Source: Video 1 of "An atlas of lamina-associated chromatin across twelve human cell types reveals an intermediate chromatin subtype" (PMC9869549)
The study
The authors differentiate human embryonic stem cells into eleven cell types from all three germ layers, then map where the genome binds the nuclear lamina protein LAMIN B1 in each type.

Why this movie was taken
It is one of the checks on the differentiated cells, here a cardiac culture. The paper's cardiac myocytes come from H9 human embryonic stem cells, grown as embryoid bodies with timed growth factors (BMP4, Activin A, bFGF, then VEGF and the inhibitor XAV) to about day 30; they can then be dissociated. The age and plating of this culture are not stated. One panel, a screen view from an AMG microscope: transmitted light, 20x objective, no fluorescent marker, so grey levels show only cell outlines and texture. The DAPI, GFP and RFP tabs are other channels, not selected. The black bars and changing intensity numbers belong to the software. No clock or scale bar is visible; frame interval not given.

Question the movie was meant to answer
How do the living cells in this cardiac culture behave over time, and does that fit the intended cell type?

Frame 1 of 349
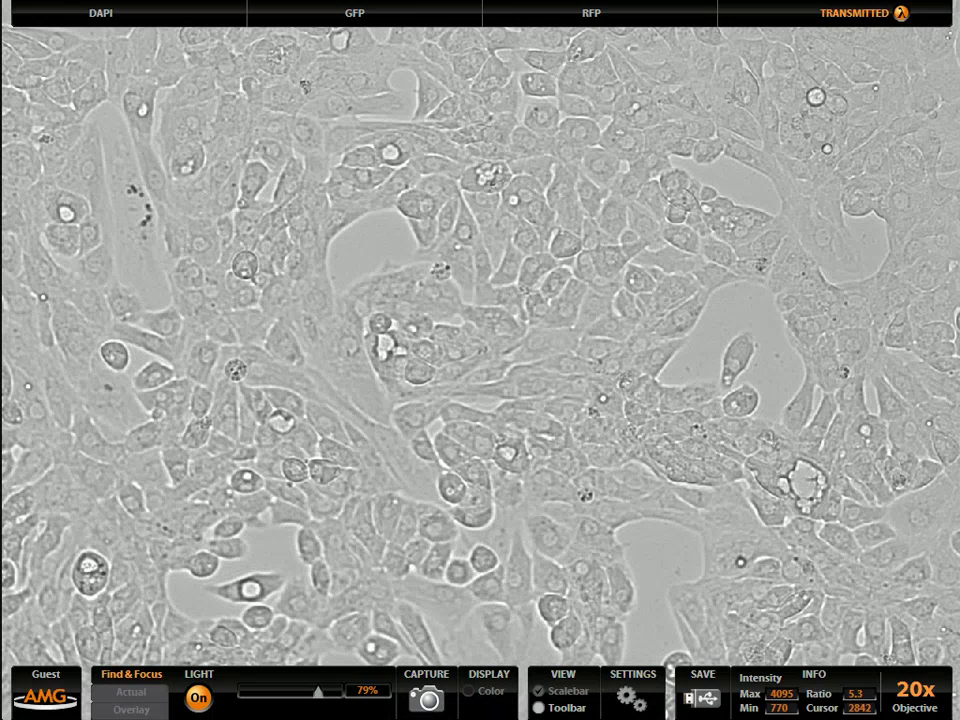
This culture should contain cardiac myocytes made from human embryonic stem cells, whose defining function is to contract. In such myocytes generally, spontaneous depolarisation opens calcium channels, the calcium entering triggers more release from the sarcoplasmic reticulum, and sarcomeres shorten until calcium is pumped away. Gap junctions pass the depolarisation on, while adherens junctions and desmosomes transmit the pull, so a connected sheet can beat together without nerves. The movie can test whether these cells do that; without a marker, movement is the evidence.

At this moment the cells form a nearly confluent, mostly single-layered sheet, with many polygonal cells abutting closely enough for coupling to be possible. Smooth, curved edges border the cell-free gaps, which suggests that the sheet is under tension and anchored at its attachments. The population looks mixed: compact cells with visible round nuclei lie beside broad, thin cells and elongated bundles, the latter possibly stromal or fibroblast-like, as cardiac differentiations often contain. Some cells are rounded or hold refractile vacuoles, and a few dark granular clusters are probably dying cells or debris, so there is some stress within a largely attached culture. No striations can be resolved, and shape alone cannot identify myocytes or show whether any are contracting.

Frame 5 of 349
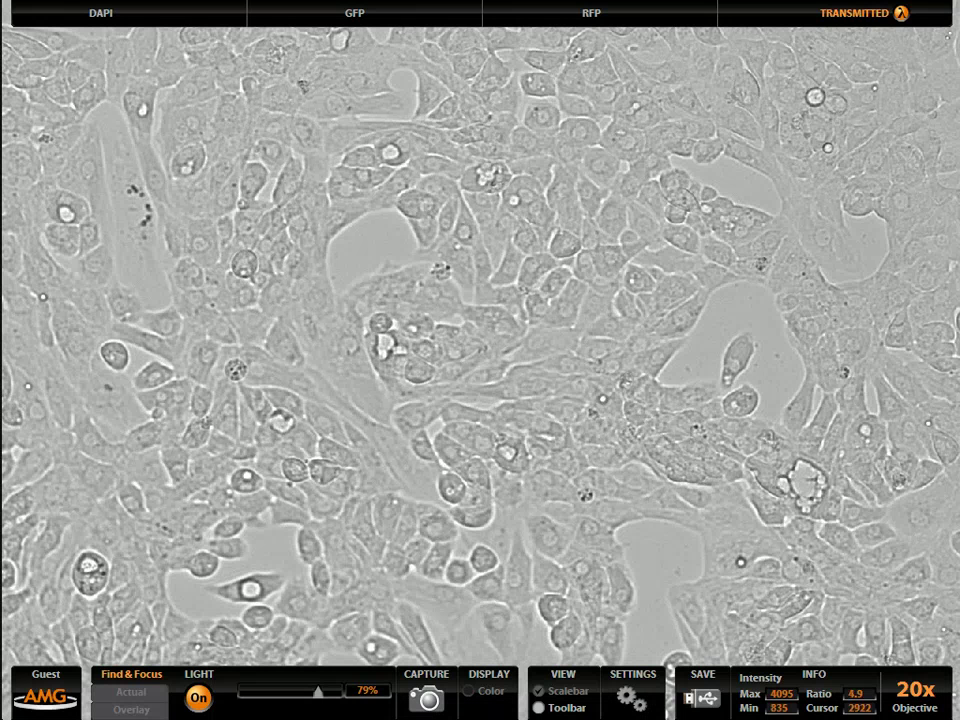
The sheet contracts here: it lies still through the first frames and then, within a single frame, cells across much of the field are pulled together. The rounded cell beside the central gap is drawn toward the compact cells next to it, the vacuolated group below the gap slides in a different direction, along its own length, and the granular bundle below the right-hand gap shifts as well. Each shift is under one pixel, a few per cent of a nuclear diameter, so it is easily mistaken for flicker. The two isolated cells in the right-hand gap stay put, which excludes a jolt of the whole dish.

A small movement that starts in separate cell groups at once, with groups pulled in different directions, is what coupled shortening should look like. In myocytes generally, a shared depolarisation would release calcium and engage the sarcomeres in many cells nearly together; no calcium signal is recorded here. One event doesn't yet show rhythm, and some moving cells may be passive neighbours tugged through their junctions.

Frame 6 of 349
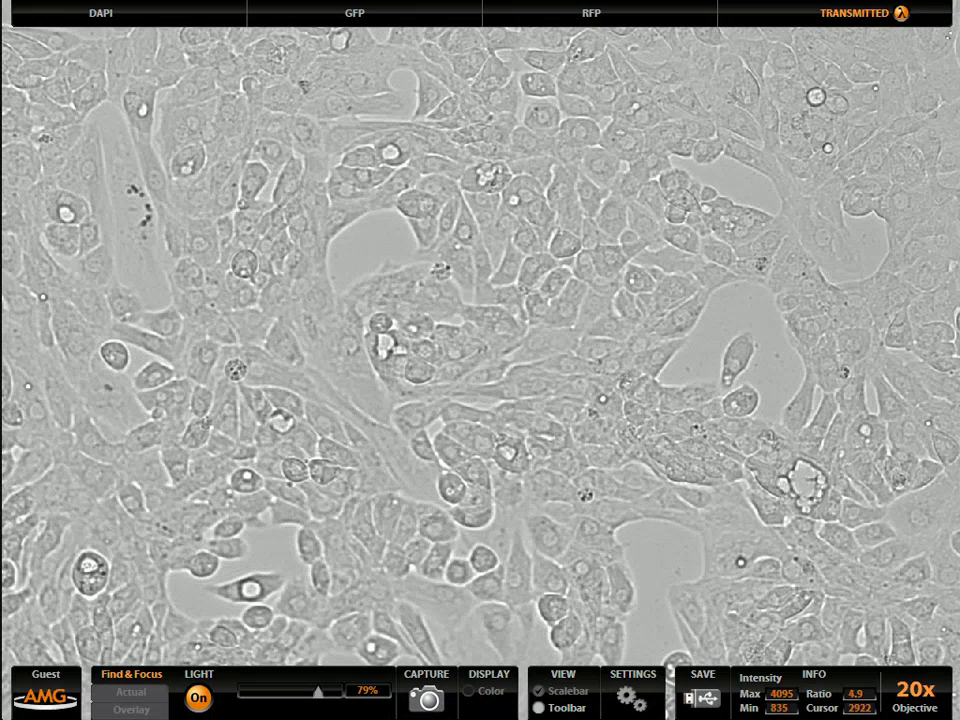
The sheet is still contracted, with the first relaxation just starting. Compared with rest, the rounded cell beside the central gap, the vacuolated group below it and the granular bundle remain displaced in the same directions as one frame earlier, and the overall shift has eased only slightly, from about 0.6 to 0.5 of a full-sized beat in this sheet.

The cells therefore hold tension for longer than it took to develop. In cardiac muscle generally, cross-bridges stay engaged until calcium has been pumped back into the sarcoplasmic reticulum or out of the cell, so shortening is abrupt and its release slower. The empty gaps show no shift and the isolated cells keep their places, so the movement belongs to the connected sheet. This fits a twitch in coupled myocytes better than random cell motion, but the frame interval is unknown, so its duration in seconds can't be given, and one twitch doesn't prove a cardiac rhythm.

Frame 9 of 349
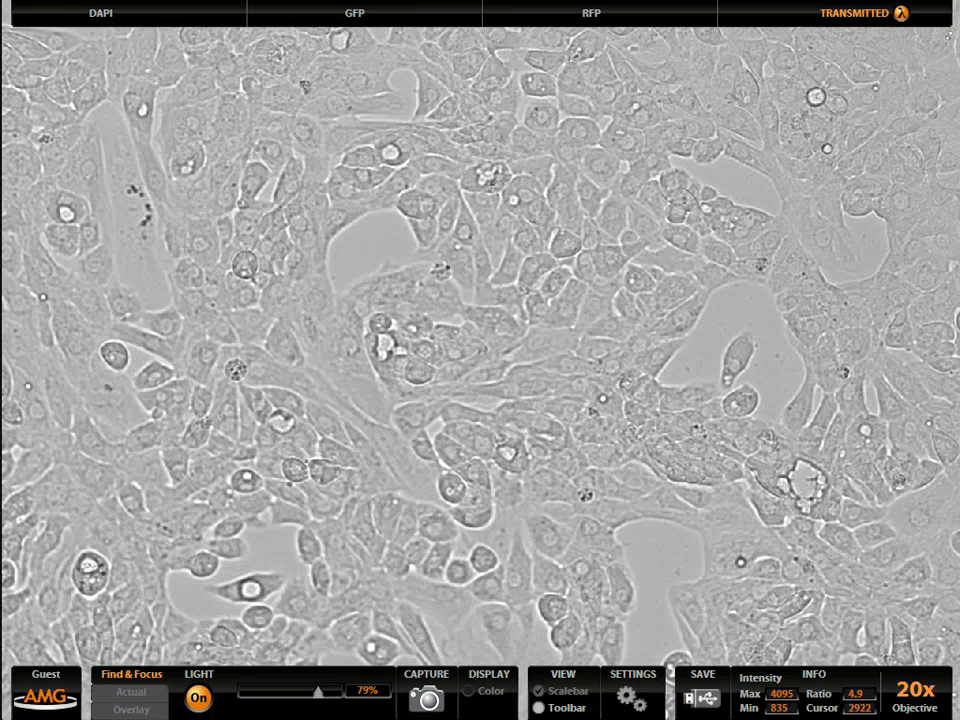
The sheet relaxes over these frames, and the cells slide back almost to where they rested before the contraction. The rounded cell beside the central gap and the vacuolated group below it reverse by about half a pixel, opposite to the direction in which they were pulled, and only about a tenth of a beat's displacement remains. The cells keep their contacts throughout.

The pull and return are now complete enough to call this one twitch. The shift from the contracted state is thus real recoil of the tissue. In myocytes generally, calcium removal lets the sarcomeres let go, and stretched neighbours, junctions and substrate attachments probably then restore the resting length. The return is slower than the pull, with a fading tail over several frames, as expected if relaxation waits on calcium clearance. Contractility of this fast, reversible kind supports muscle identity, although a repeat at a regular interval is needed before it can be called a heartbeat-like rhythm.

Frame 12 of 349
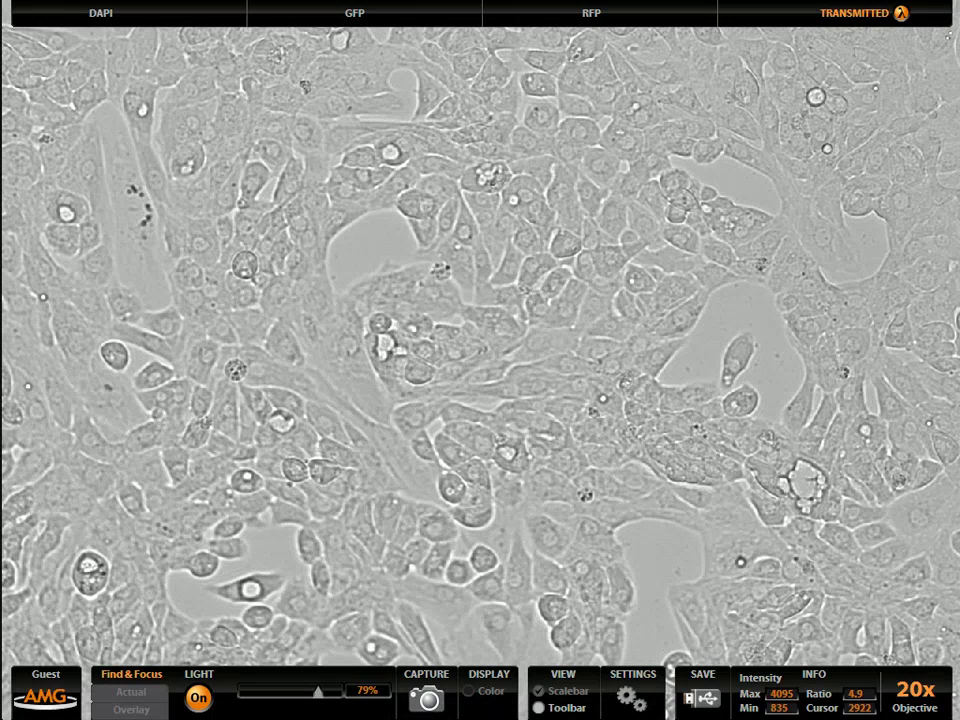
The sheet finishes relaxing and is at rest. The last traces of displacement disappear, and the rounded cell beside the central gap, the vacuolated group below it and the granular bundle now sit where they did before the first contraction, with the same contacts.

This full return means that the twitch left no residual shortening and that the junctions and attachments held. In myocytes generally, this pause is the diastolic interval: cytosolic calcium is low, the sarcomeres are disengaged, and the membrane drifts back toward threshold if the cells are pacemaking. Non-muscle cells would look identical in these frames, so the evidence for myocytes rests on the preceding contraction. The next test is whether the same cells move again, in the same directions.

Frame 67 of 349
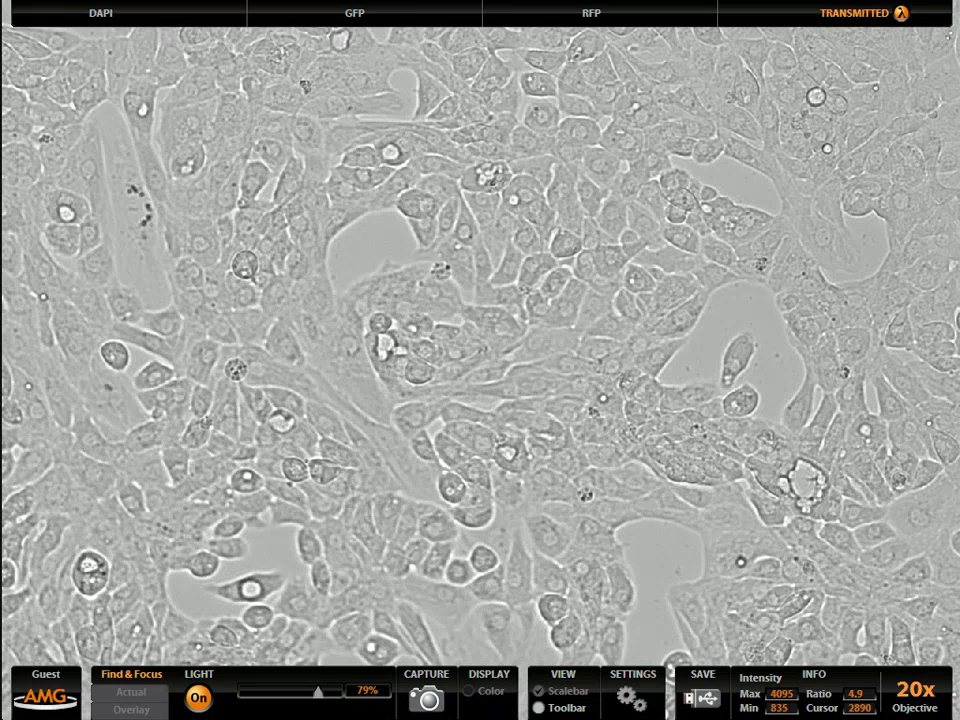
The sheet beats repeatedly over this stretch, contracting five times at intervals of about 10 to 12 frames, and is back at rest in this frame. Each time the same cells are pulled in the same directions and return: the rounded cell beside the central gap, the vacuolated group below it, the long cells beneath, and the granular bundle with the large vacuolated cell. The fifth beat looks much weaker than the other four in most of the sheet; some myocytes may have contracted less, or its peak may have fallen between recorded frames.

Regular, fully reversed contractions without visible stimulation fit spontaneously active cardiac myocytes, in which membrane pacemaking and calcium cycling generally set the rhythm. Widely separated groups start moving in nearly the same frame, so they are probably electrically coupled. The two isolated cells in the right-hand gap don't move, so they are either non-muscle or quiescent, and their stillness rules out vibration of the dish. Between beats the gaps and contacts are unchanged, so adhesions carry the repeated load.

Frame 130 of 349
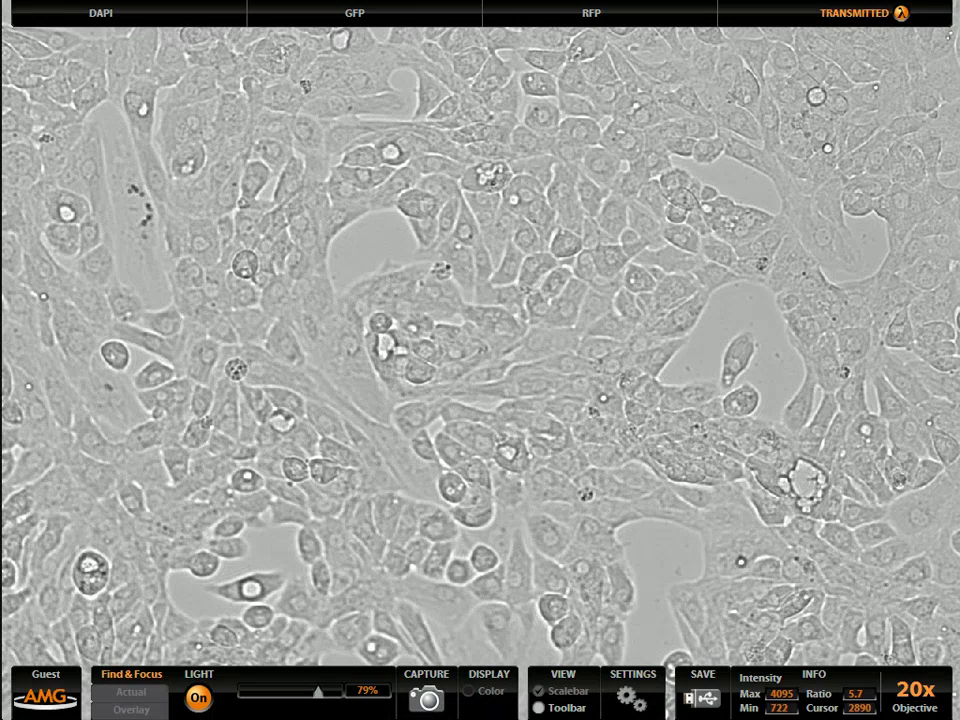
The sheet goes on beating, with six contractions at intervals of about 9 to 12 frames, and the frame shown catches it at rest. Cells on either side of the thin, pale cells beside the central gap are pulled apart with each beat: the compact cells and rounded cell move one way, and the vacuolated group below the gap moves another, so the pale strip between them is stretched by a few per cent and then recoils.

The pattern shows several contracting centres in one sheet. The clusters that draw together probably contain the myocytes, and the stretched cells between them are probably passive stromal-like cells or weaker myocytes that bear the load. That they contract almost together implies that excitation crosses or bypasses the strip; in other cultures, fibroblasts can link separate cardiomyocyte groups and let them synchronise, with slowed conduction (PMC3123623). Each relaxation is complete, so calcium is probably being cleared between beats and no contracture builds up.

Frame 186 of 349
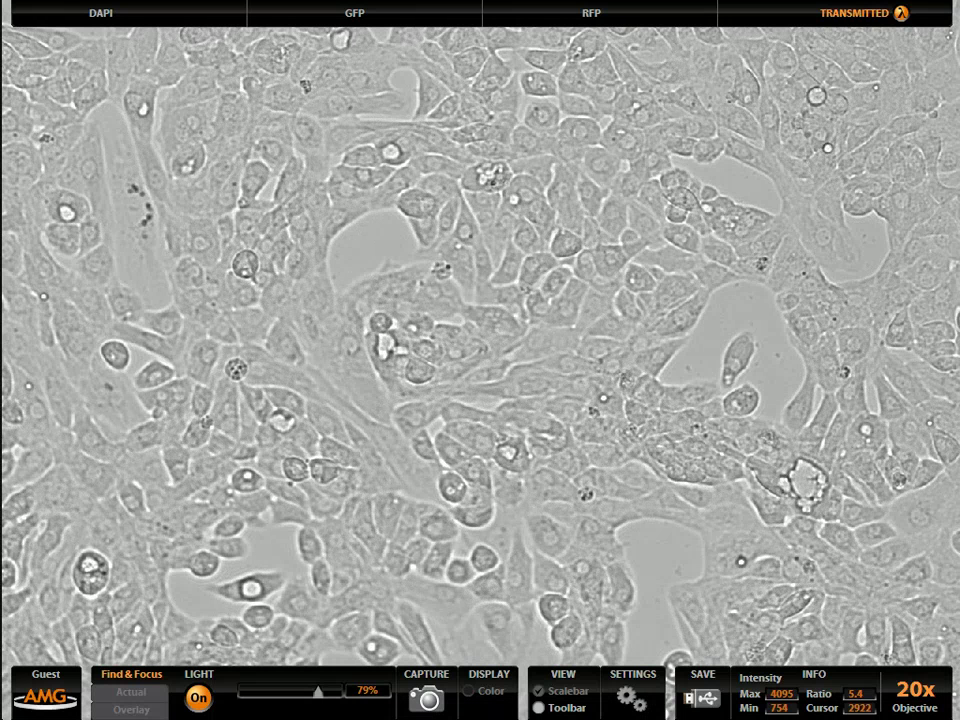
The sheet beats five more times, at intervals of about 9 to 14 frames, and is at rest again in this frame. The rhythm is steady, and the rounded cell, the vacuolated group and the granular bundle repeat the same excursions of about half a pixel to one and a half pixels, at most about a tenth of a nuclear diameter. Between beats, the sheet returns to the same arrangement, with no lasting shortening, stretch or loss of contact.

A small but highly repeatable stroke fits myocytes firmly attached to the dish and tied to passive neighbours, where most of the force is spent against adhesions. Immature myofibrils could also limit it. Because spontaneous myocyte beats generally follow one another within a second or a few, the recording probably covers only seconds to minutes. The lack of cell migration over so short a time says little about adhesion or health. The two isolated cells in the right-hand gap still don't twitch, although single stem-cell-derived myocytes can beat alone in other cultures (PMC8178324), so they are probably non-muscle or quiescent.

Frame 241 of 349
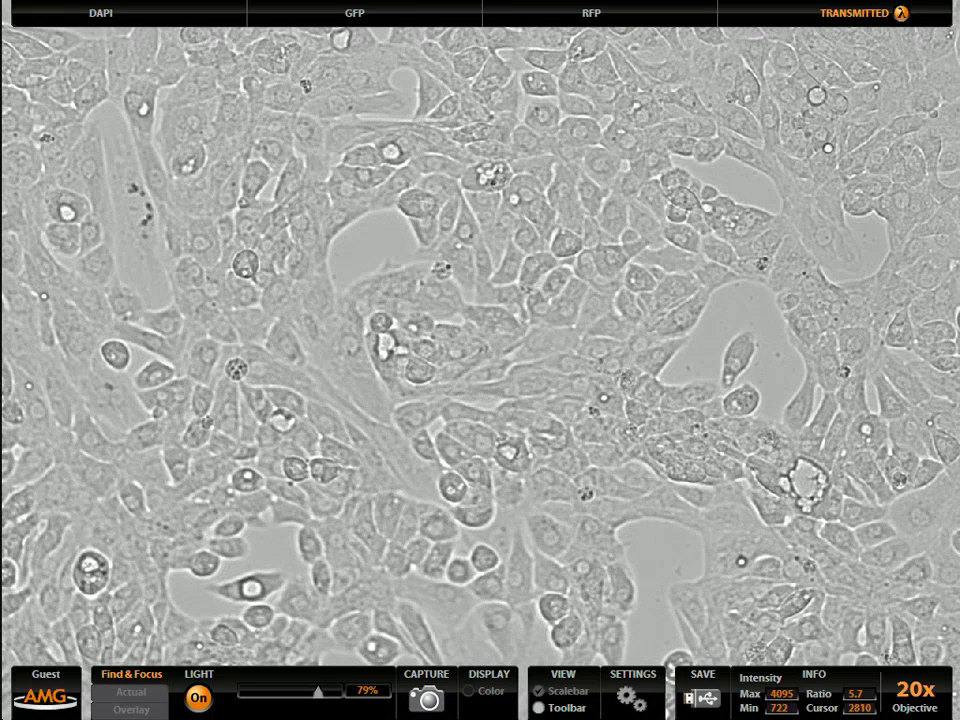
The sheet contracts five more times before this frame, at intervals of about 8 to 12 frames, and is at rest here. The long, thin cells beneath the vacuolated group are pulled along their length with each beat and then return without buckling, while the cells on the near margin of the central gap shift by somewhat under a pixel and the empty gap itself shows nothing.

These long cells lie between moving groups, so they may be transmitting force as well as producing it. Shortening myocytes at one end would tug them through adherens junctions and desmosomes, and their elasticity would help restore length; whether they have sarcomeres can't be told. The gap's outline is the same at every rest, so the free-edge cells stay anchored against the repeated pull. The contractions remain synchronous across the field to within about a frame, which supports electrical coupling over mechanical tugging alone, since separate groups are pulled in different directions.

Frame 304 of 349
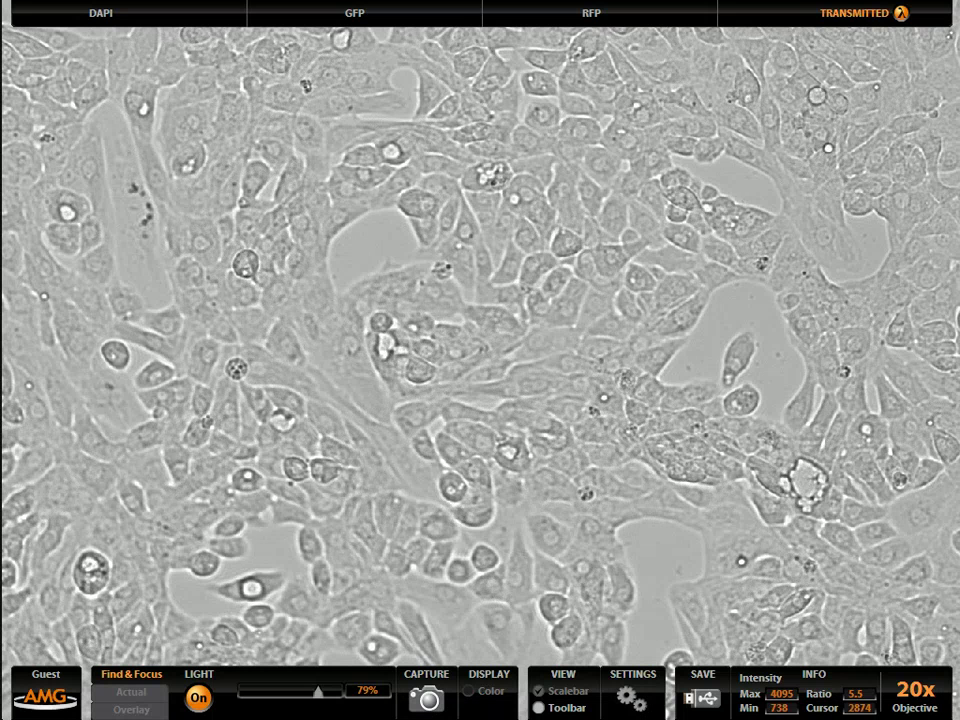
The sheet keeps beating, with six contractions over this stretch at intervals of about 10 to 12 frames, and this frame falls in a rest. The amplitude is much as before, and the vacuolated group, the long cells beneath it and the granular bundle return to register each time, with the bundle still joined to the large vacuolated cell.

The sheet shows no sign of tiring. In myocytes generally, incomplete calcium clearance would leave residual tension that builds up, and failing excitation would lengthen the pauses or shrink the beats; neither appears. The large vacuolated cell moves as a unit with its neighbours toward the right-hand gap and back, so it may be pulled passively and needn't be a myocyte. Repeated, synchronous, fully relaxing beats now make cardiac myocytes the best explanation for the active clusters, although the proportion of myocytes in the sheet can't be read from motion alone.

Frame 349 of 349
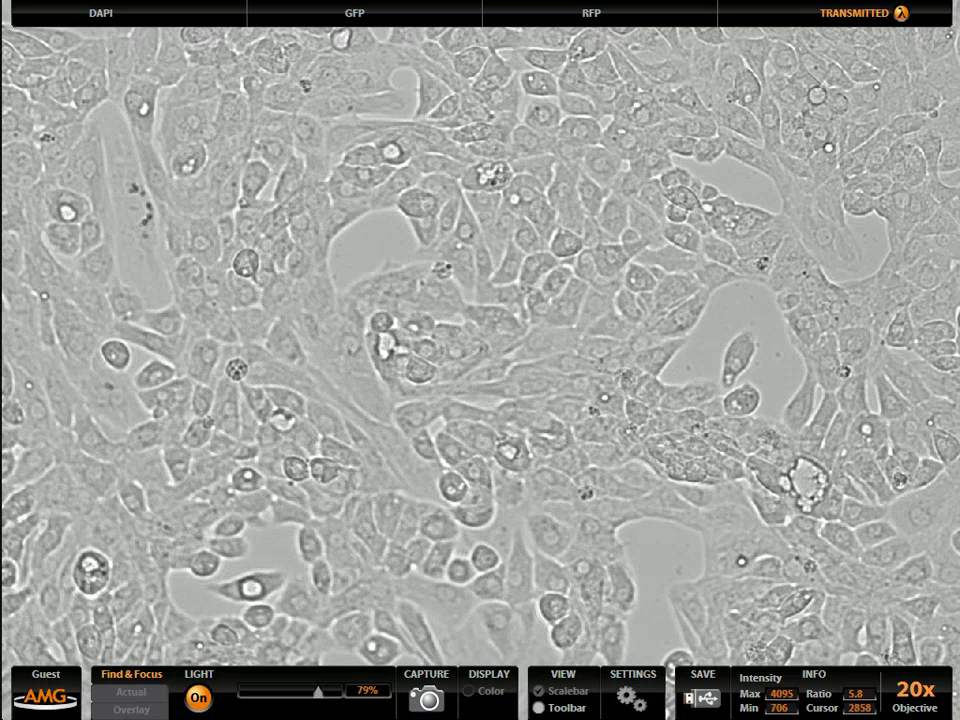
The sheet beats four more times and the last frame catches the start of another contraction: parts of it, including the rounded cell beside the central gap and the large vacuolated cell, have already begun their usual shift. The rhythm therefore runs from the beginning of the recording to its end, with no net shortening, stretching or loss of contact between beats.

Across the movie, the cells show what the intended type should do. Clusters throughout the connected sheet shorten together, spontaneously and at near-regular intervals, and fully relax, while the isolated cells in the right-hand gap stay still. This fits electrically coupled, spontaneously active cardiac myocytes in a mixed culture. It doesn't show sarcomeres, calcium or the share of myocytes, and passive cells tugged by their neighbours also move. Calcium imaging would separate active from dragged cells, and cardiac troponin staining would identify the myocytes.

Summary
This culture is a nearly confluent, mixed-looking sheet anchored around cell-free gaps, and it beats throughout the recording. From frame 5 to the end, the sheet contracts 32 times, one of them much weaker (near frame 61), and a further contraction is starting in frame 349. Beats begin on average 10.8 frames apart (standard deviation 1.2, range 8 to 14). In cardiac myocytes generally, each depolarisation raises cytosolic calcium and shortens sarcomeres; calcium removal and elastic recoil then restore length. The motion fits this: most of the shift appears within about one frame and fades over the next four or five.

Each beat moves cells by about half a pixel to two pixels, at most about a tenth of a nuclear diameter, so it is hard to see in still frames. Over about two-fifths of the field the mean shift exceeds 0.3 pixel. Different groups are pulled in different directions, the same ones each time, and the average over the field is close to zero. Between beats the gaps, contacts and vacuolated groups return to the same arrangement, apart from a slow uniform image drift of about one pixel. The unknown frame interval leaves the beat rate unknown.

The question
Answered for behaviour, partly for identity. The cells beat rhythmically, spontaneously and nearly together across the sheet, with full relaxation and no loss of contacts. That fits cardiac myocytes and is the behaviour this culture was meant to show. Shaking of the dish can't explain it: the two isolated cells in the right-hand gap move by less than a tenth of a pixel, while connected groups move in different directions. A second cardiac culture from the study, filmed at 40x, also shows repeated rhythmic movement.

The movie doesn't show what fraction of cells are myocytes, because passive neighbours can be tugged. Nor does it show striations, membrane potential or calcium.

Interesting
1. Thin, pale cells beside the central gap are stretched by a few per cent when the clusters on either side contract. They may be passive stromal-like cells or weaker myocytes loaded by stronger ones. Confidence is good for the stretch and low for the cell type. Cardiac troponin T and vimentin staining of the same field, aligned with a displacement map, would test it.

2. Ten regions spread over the field usually begin each beat in the same frame. One pacemaker and fast electrical spread could explain this; in other stem-cell-derived sheets, excitation travels in one direction while contraction begins at several sites (PMC7511828). Confidence is high for synchrony to within about a frame, but conduction direction is beyond this sampling. Faster, time-stamped voltage or calcium imaging with connexin 43 staining would measure lag and coupling, and would show whether the interval variation exceeds sampling error.

3. The large vacuolated cell beside the granular bundle moves with its neighbours at each beat, and the two isolated cells don't move at all. The vacuolated cell may be dragged passively, its vacuoles reflecting stress, degeneration or fluid-filled spaces. The isolated cells may be non-muscle or quiescent, since single stem-cell-derived myocytes can beat alone in other cultures (PMC8178324). Confidence is low for these identities. Local calcium imaging, electrical pacing and viability or lysosome dyes would separate the possibilities.

